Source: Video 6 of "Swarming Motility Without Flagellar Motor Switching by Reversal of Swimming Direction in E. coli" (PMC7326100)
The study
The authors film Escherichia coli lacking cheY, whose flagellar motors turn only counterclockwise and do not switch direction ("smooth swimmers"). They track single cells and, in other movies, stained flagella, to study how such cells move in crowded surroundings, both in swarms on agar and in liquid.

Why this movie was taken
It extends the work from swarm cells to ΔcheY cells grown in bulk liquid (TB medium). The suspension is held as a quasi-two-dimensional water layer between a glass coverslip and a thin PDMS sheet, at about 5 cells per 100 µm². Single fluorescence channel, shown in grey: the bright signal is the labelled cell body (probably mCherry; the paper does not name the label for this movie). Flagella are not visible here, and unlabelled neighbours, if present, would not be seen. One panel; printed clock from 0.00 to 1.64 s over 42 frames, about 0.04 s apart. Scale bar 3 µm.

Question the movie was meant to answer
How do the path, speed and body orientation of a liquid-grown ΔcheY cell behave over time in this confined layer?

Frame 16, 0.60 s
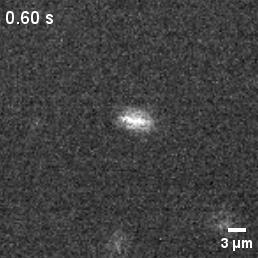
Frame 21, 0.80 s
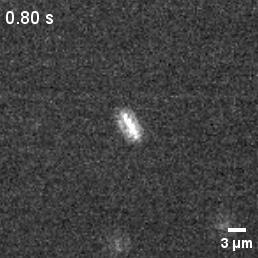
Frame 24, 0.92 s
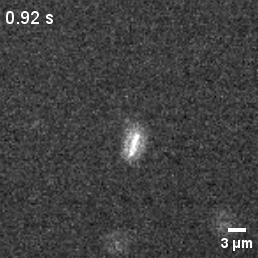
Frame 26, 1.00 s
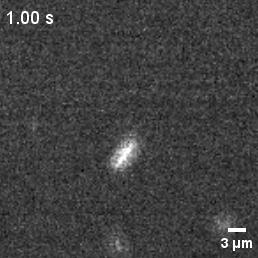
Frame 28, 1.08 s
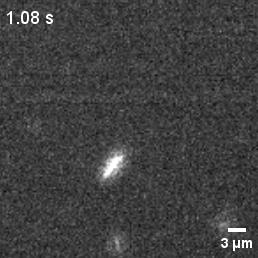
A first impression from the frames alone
A ΔcheY cell in liquid stalls, turns and leaves with its other pole in front, without motor switching being available. Frames: the cell makes almost no headway for about 0.2 s. It then backs about 1.6 µm along its own axis in one frame interval while the axis turns only about 10°, and the former rear pole leads to the end of the movie, about 0.8 s. Established: without CheY the motors should turn only counterclockwise, so a tumble or motor reversal is not expected. Inference: filaments or the whole bundle moved to the other end, giving a tumble-like pause and reversal without the chemotaxis signal. This is probably the event the movie was chosen to show. Its trigger, and whether it needs crowding, are not shown. It is one event in one cell.

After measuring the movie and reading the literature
Non-switching bacterium stops, pivots, leaves tail first
In one film of one bacterium whose flagellar motors should not be able to change direction, the cell stops for a fifth of a second, swings round its front end and swims off with its former rear end leading, which is what the authors made the film to show.

The event is real, in the one cell filmed. It swims at about 24 µm/s with one pole leading, then nearly stops for 0.20 s, from frame 17 to frame 22. Those five intervals are the only ones slower than 13 µm/s. Background spots show no steady drift, and the cell's fitted size and brightness are level.

During the stop the body turns 46 degrees about a point 1.1 µm ahead of its centre, close to the front pole, as if that end were held. It then moves 1.5 µm backward along its axis in one interval, turning only 9 degrees. Another 57 degrees of turning follows while it is already backing, this time about no fixed point. It leaves at about 31 µm/s, old rear pole in front, until the film ends. Axis steps never exceed 31 degrees in this stretch, so the unmarked poles are very unlikely to have been confused. The path bends by only 51 degrees; without the body axis it could pass for an ordinary tumble.

Why it reverses is not tested by this film. It shows no filaments, no motor and no unlabelled neighbours. The reader's inference, that filaments moved to the other end without a motor switch, rests on S7, one stained cell in the same kind of layer, whose filaments spread along its side and re-form at the old head, and on the authors' account. Among the other movies, tracking gives a pole change in S1 and S3, and the bundle changes side by eye in S5 and S7; S4 rests on the authors' marking. All were selected, and their timing and turning differ. A neighbour or brief sticking to a wall could have stopped this cell.

None of this is new. The paper captions the movie as a typical reversal, prints its frames in Figure 5B with the old head marked, explains it by filament rolling about a pinned head, and plots reversal frequency against density for swarm cells. The nearest other report mostly involves a motor switch.

One measurement does not match the published scheme: this body turns clockwise on screen, as does S7 by eye, while the scheme and the swarm examples turn counterclockwise. With two cells on each side and an unstated viewing side, it is a weak lead. I score the finding low because it is the movie's stated purpose.

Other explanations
1. The same pole leads throughout after an unseen U-turn. Needs a swing of at least 149 degrees in one 0.04 s interval; the axis follows smoothly. About 2%.
2. An unseen neighbour pushed or carried the cell back. Possible for the first one or two backing intervals; does not fit about 0.76 s of mainly axis-aligned swimming at about 31 µm/s. As sole cause about 3%; as the thing that stopped the cell, likely but unseen.
3. Residual clockwise motor rotation or a filament shape change. Unlikely on established grounds in a cheY deletion; the authors report filaments always normal in the reversals they stained. Not tested in this unstained cell. About 10%.
4. Front pole briefly stuck to glass or PDMS instead of blocked by a neighbour, then the same filament rolling. Fits the stall pivot equally well. Perhaps 25% as the trigger; it leaves the reversal unchanged.
5. Tracking, drift, splice or focus artefact: under 1%.

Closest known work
Nearest: PMC7326100 (source, opened): same movie, event and explanation. Left as new: only the measured duration, pivot position and turning direction in this one cell.
PMC5703839 (opened, passages): soft agar, Salmonella, also E. coli; filaments flip to the other side of the cell. Differs: 84 of 86 escapes followed a counterclockwise-to-clockwise motor switch.
PMC6502825 (opened, passages): E. coli trapped in porous media escape when the bundle transiently opens and re-forms. Differs: the passages read do not describe a cheY deletion or pole-resolved reversal.
PMC7522084 (opened, passages): forward-backward swimming in E. coli with a FliC mutation. Differs: motor switching with fixed filament shape.
PMC8092623 (opened, passages): E. coli in microchannels; the passages found do not address this event.
Turner et al. 2010, wild-type swarm reversal with filament shape change: known only through the source paper, not opened.

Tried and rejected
Pole-swap tracking error, drift, repeated frames and focus change were tested and rejected. No labelled obstacle is visible at the stall site. Pivot fit over frames 22-26 found no fixed point, so I do not extend the pinned-head description past the stall. Axis turning rate was +41 degrees/s before and -23 degrees/s after; too short and obstacle-prone to read as a change of wall. Seven searches returned no earlier report of this reversal in cheY-deleted cells other than the source; the search covers titles and abstracts only.

